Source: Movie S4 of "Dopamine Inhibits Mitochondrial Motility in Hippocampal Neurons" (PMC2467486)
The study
The authors culture hippocampal neurons from E18 rat embryos, film mitochondria by time-lapse fluorescence microscopy, and test how dopamine, drugs acting on its receptors, and serotonin affect mitochondrial movement.

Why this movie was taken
The authors wanted to check whether the mitochondria of dopamine-treated neurons were impaired, using the vital dye JC-1, which reports mitochondrial membrane potential. This movie is from a parallel culture given FCCP, a mitochondrial uncoupler, as the comparison for the dopamine-treated culture. It is a single panel; only red signal on black is visible. Red JC-1 fluorescence generally marks mitochondria with high membrane potential; the paper does not describe the display colour. The caption says the series is after FCCP was added, but the exact time of addition and the dose are not given. The printed clock runs from 00:00:00 to 00:39:00 (read as h:min:s) over 40 frames, about 1 min apart. No scale bar; scale and objective for this movie are not stated.

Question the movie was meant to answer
Does the JC-1 signal change over time in cultured neurons exposed to FCCP, and if so, how and where?

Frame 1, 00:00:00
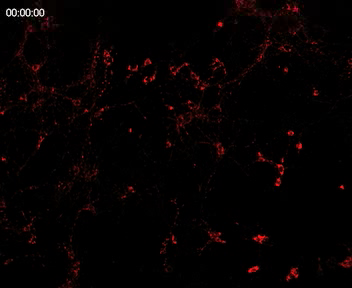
These cultured rat hippocampal neurons keep their mitochondria energised: the respiratory chain pumps protons out across the inner membrane, and the resulting gradient, negative inside, can drive ATP synthase and supports calcium uptake. In E17-E18 rat hippocampal cultures, however, most ATP was found to come from glycolysis, and ATP synthase could run in reverse [PMC3541538], so these mitochondria may already lean on glycolytic ATP. They crowd the cell bodies and are also distributed along axons and dendrites. JC-1 is a cation that accumulates with this potential and forms fluorescent aggregates where it is concentrated. FCCP carries protons back across the inner membrane and short-circuits the gradient; in embryonic hippocampal neurons, 1 micromolar FCCP cut the JC-1 ratio about fourfold [PMC3541538].

At the first time point many mitochondria still hold JC-1 aggregates, so the potential has probably not fully collapsed across the culture, although FCCP is said to be already present. Bright clusters, some ringing a dark centre that is probably the nucleus, mark cell bodies, and strings of dimmer puncta trace mitochondria along neurites. The dimmer neurite signal need not mean lower potential, because isolated thin mitochondria contribute less light than packed somatic ones. With no pre-drug frame, I cannot tell whether some potential has already been lost; aggregates may also lag behind depolarisation.

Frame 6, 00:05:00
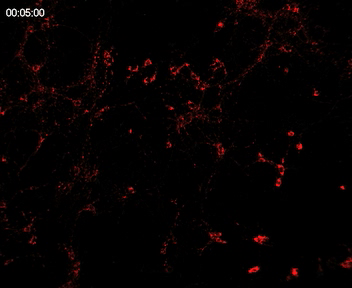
Most mitochondria keep their JC-1 aggregates through these five minutes, so FCCP has not produced a culture-wide collapse of the signal. Packed somatic mitochondria and most strings along neurites persist in the same places. FCCP typically depolarises mitochondria within seconds to minutes in other cells, so this persistence needs explaining. The effective dose may be low enough for faster respiration, perhaps with ATP synthase running in reverse, to offset the proton leak. Alternatively, the potential may already have fallen while the aggregates dissolve slowly; this signal alone cannot separate the two.

A few local losses stand out: a small cluster beside a beaded neurite low in the field dims to about half by 2 min and to a third by 5 min, and one cell body near the bottom keeps signal mainly in one part. These may be early depolarisation in individual cells or parts of cells, though mitochondrial displacement could also explain them. The sharper look of some fine neurites after the first frame is largely the recording settling, so it says little about their potential.

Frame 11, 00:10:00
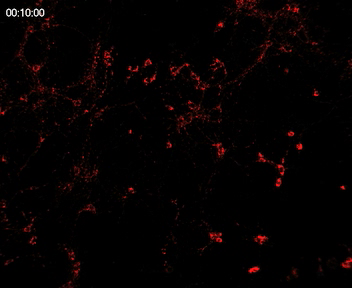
Individual cells are now losing JC-1 aggregates while most of the culture holds them, so the response to FCCP looks uneven from cell to cell. One cell body near the lower edge, still bright at 6 min, fades over about two minutes to faint residual puncta in the same place, while its similarly bright neighbour does not dim. That contrast argues against bleaching or a field-wide focus shift, though this one cell could have lifted out of focus. If it did depolarise, aggregates here can dissolve within minutes, which weakens my earlier idea that slow dissolution explains the persistence elsewhere. Probably its respiration and reverse ATP synthase activity could no longer offset the proton leak, or its mitochondria underwent permeability transition.

Other somata respond in the opposite direction: the large one below the central cluster and one at the lower-right edge gain roughly 15-30% in these five minutes. Their mitochondria may be drawing together, or taking up more dye; focus could contribute. A nearby lower-centre soma loses the mitochondrial signal in its short extension by about 8 min while its body brightens and looks more compact, which fits mitochondria gathering inward or loss confined to the extension.

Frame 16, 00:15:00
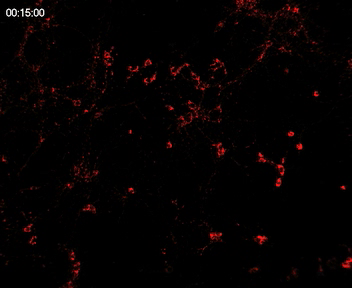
The depolarising response is spreading, and neurons still reach it one at a time. Another bright cell body near the lower edge holds its JC-1 aggregates until 12 min, then falls to about a third within two minutes, leaving a faint remnant in place. In the upper-left network, a ring of somatic mitochondria dims mainly after 13 min, and neurite strings around it thin, so that network loses about a quarter of its signal. Puncta there mostly fade where they are, so aggregate loss explains this better than transport away.

Somata that have not failed do not merely stay bright; many keep brightening, which makes uniform bleaching unlikely. In the lower left, one soma gains about 40% in five minutes while the neurite trailing from it empties, as if its mitochondria were being drawn into the cell body, although dye moving between mitochondria, true hyperpolarisation or a slow focus change toward the somata could also raise the signal.

Each cell probably resists FCCP's proton leak until its respiratory capacity or ATP reserve for reverse ATP synthase runs out, or permeability transition opens; the signal cannot say which. Sparse neurite mitochondria may simply drop below detection sooner, so their loss need not mean they are more vulnerable.

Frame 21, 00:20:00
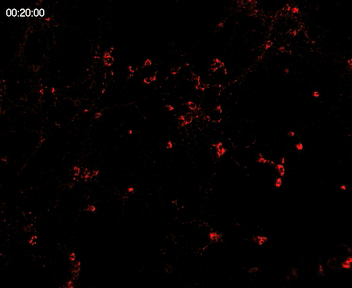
Aggregate loss is now reaching more cells, including the network toward the upper right, and each soma still goes on its own schedule. In the left half, a ring of somatic mitochondria holds its JC-1 aggregates until about 17 min, then fades to a ghost in place by 19 min. A soma near the lower-left edge, which had roughly doubled in brightness, loses two thirds of its signal in the single minute after 17 min while its neighbour persists. A gradual rise ending in a sudden fall suits a cell whose compensation fails abruptly better than steady dye loss. On the right, a compact soma begins to dim after 18 min and halves in the last minute, so that side is not exempt.

Neurite strings are thinning in both upper networks and between the central somata, leaving signal increasingly restricted to cell bodies. Survivors meanwhile brighten and condense: a scattered somatic cluster at left becomes fewer, brighter clumps, and total signal over the whole cluster rises, so selective loss of dim puncta cannot be the whole explanation. Mitochondria rounding or drawing together, common under uncoupling, would concentrate the dye; redistribution of JC-1 from failed cells, hyperpolarisation or a focus change toward the somata remain possible.

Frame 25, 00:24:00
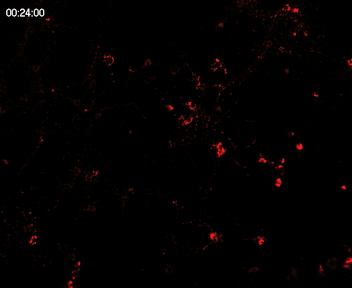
This is the busiest stretch so far: about a third of some 75 bright somatic and neurite sites fall below half their peak between 21 and 24 min, across the left, central and upper-right culture. Each crossing is fast. A compact soma below the central cluster loses most of its JC-1 aggregates between 21 and 22 min, and another, left of centre, nearly halves between 20 and 21 min. In the upper-right network, a soma that had been brightening drops between 22 and 23 min. In the paired somata above, the lower one fades to a ghost by 24 min while the upper one dims to a faint ring. The central cluster changes little except at its right side, where one soma goes between 22 and 23 min and a smaller clump follows in the last minute.

These step-like drops at different times in neighbouring cells again favour abrupt failure of compensation over gradual bleaching. Compact shape is evidently no protection. The survivors probably have more respiratory or glycolytic ATP reserve, or took up less FCCP, but dye loading could also differ. Loss can stop partway: a soma at the lower-right edge drops by about a third after 20 min, then steadies near its starting level. The mitochondrial ring in the large upper-left soma becomes incomplete by 24 min, suggesting that loss may begin in part of a cell.

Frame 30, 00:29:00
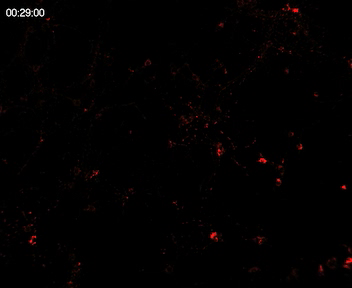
The central somata, among the longest holdouts, now lose their JC-1 aggregates, so the depolarising response has reached the middle of the culture. Three neighbouring cell bodies there hold until about 26 min, then break down almost together over two minutes. They may share a similar energy reserve or affect each other through released glutamate or potassium, but coincidence is possible. The large soma just below had nearly doubled in brightness by 25-26 min, then falls to less than half its peak by 29 min. The upper-left soma whose ring was incomplete at 24 min is nearly gone a minute later, which supports partial loss as the start of that cell's collapse. Somata at right dim to small, faint rings.

Puncta around the failing central cluster, probably neurite mitochondria, go the other way: several roughly double in place between 24 and 29 min. That argues against simple loss of light or dye and qualifies my 20-min view that signal was retreating to cell bodies. These mitochondria are probably still polarised and may be taking up JC-1 released by the collapsing somata, though a focus change toward the neurites could also brighten them. The lower-centre soma keeps a bright core but dims in the last minute, while a compact soma right of centre is still brightening, so resistance to FCCP remains cell-specific.

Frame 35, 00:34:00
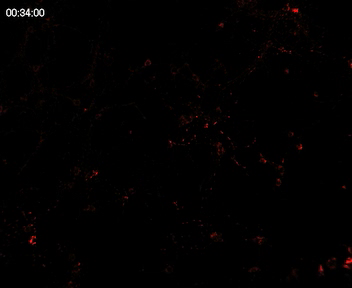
Several holdouts now lose their JC-1 aggregates, so what looked like resistance to FCCP in the lower-centre soma was only delay. That cell goes in steps: its bright core has already lost about a third by 31 min since 29 min, then drops sharply by 32 min and keeps fading in place. A compact soma right of centre, at its brightest at 30 min, halves in the same minute, leaving a small remnant and a faint ring. Nearby signals hold steady, which argues against a field-wide imaging change; the shared timing of these separated cells may be coincidence. The large soma below the central cluster and one near the right edge dim earlier, mainly by 30 min.

Cells that have already failed change little, remaining faint rings. They may retain some potential or undissolved aggregates, or show weak monomer emission. Beaded mitochondria in neurites around the central somata continue to brighten, so they are holding aggregates and gathering more while the adjacent somata stay dark, probably through local differences in energy demand, supply or released dye. Two signals near the lower-right edge, a ring and a compact cluster, also grow slowly, so not every cell is losing potential-dependent dye. Somata at the top right and lower left still hold bright aggregates, though both have begun to dim.

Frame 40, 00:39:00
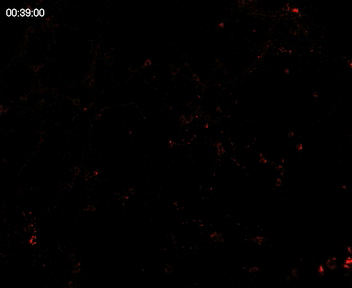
Mitochondria in the central neurites are now losing their JC-1 aggregates, so their outlasting the nearby somata was a delay rather than protection. Having brightened until about 35-36 min, the beaded strands lose roughly a third of their signal by 39 min. One elongated mitochondrion keeps most of its signal to 38 min and is gone at 39 min, while the punctum beside it remains. Neurite mitochondria are often separate electrical units, so each could fail alone, although this one might have moved or left focus. A rise followed by a sudden loss repeats, later and in single mitochondria, what many somata did. The faint somatic rings nearby barely change, which argues against a general focus shift. The clumped soma left of centre also shrinks to essentially one bright point, suggesting partial collapse within a cell.

Somata at the top right, lower left and lower-right edge still hold aggregates, and two at the lower-right edge are still brightening, so loss is extensive but incomplete at 39 min. The staggered course fits uncoupling against unequal energy reserves. The companion dopamine-treated culture, also filmed once a minute, loses only about 5% of its JC-1 signal in the same time, so light and dye loss alone are unlikely to explain this decline if exposure was alike.

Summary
Neuronal mitochondria pump protons outward, and the resulting potential can drive ATP synthesis and gathers JC-1 into fluorescent aggregates. FCCP leaks protons back in, so a mitochondrion keeps its potential only while respiration, or ATP synthase running in reverse, can compensate. Embryonic rat hippocampal neurons make most ATP by glycolysis [PMC3541538], which could feed that reversal.

At 0 min, somata and neurites across the culture hold aggregates, and little is lost by 5 min. One soma near the lower edge fades by 10 min. Many others first brighten and condense, some about twofold, before failing. Between 10 and 20 min, more somata fail at separate times, and neurite strings thin in both upper networks. Failures are most frequent at 21-24 min, central somata go by 29 min and further holdouts by 34 min. Beaded neurites around the central somata brighten as those somata collapse, then dim after about 36 min. Faint somatic rings remain, with bright aggregates in a few cells at top right, lower left and lower right. Unequal energy reserves probably explain the staggering, but this movie measures none.

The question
Yes: the JC-1 signal falls by nearly three quarters across this FCCP-treated culture in 39 min. The whole-field signal is almost flat for 12 min, because early losses are balanced by somata that brighten. Loss is staggered from cell to cell, mostly in place, in both somata and neurites, and is incomplete at 39 min. Because neighbouring cells drop at different times, often after brightening, uniform bleaching or defocus cannot explain the whole pattern.

The movie answers clearly whether, how and where the signal changes, but only partly whether FCCP causes it through depolarisation. The companion dopamine-treated movie, at the same frame rate, loses about 5% in 39 min and under 30% in some 160 min, which makes light damage or dye loss alone unlikely if exposure was alike. Still, the addition time and dose are not given, no monomer channel is visible, and there is no untreated series. This movie itself shows nothing about dopamine-treated mitochondria.

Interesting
1. Individual somata lose aggregates abruptly after long delays, many within one to three minutes. This could mark a threshold, such as exhausted ATP reserve or permeability transition. I am confident of the staggering, unsure of the cause. Test with TMRM and an ATP sensor together, adding oligomycin or cyclosporin A.

2. Neurite mitochondria around the central somata brighten severalfold from about 22 to 36 min while the somata collapse, and then fail themselves, whereas strings in the upper networks thin early. They may take up dye released by failed somata, or local energy supply or demand may differ; focus could contribute. I am confident of the pattern, unsure of the cause. Test by tracking single mitochondria in three dimensions with axon and dendrite markers.

3. Brightening before failure is widespread: the large soma below the central cluster and one at lower left about double before collapsing, and two at the lower-right edge are still rising at 39 min. Mitochondria may be drawing together, hyperpolarising or taking up released dye, while slow focus drift toward the somata is a rival explanation. Test with z-stacks, ratiometric JC-1 and a vehicle control.

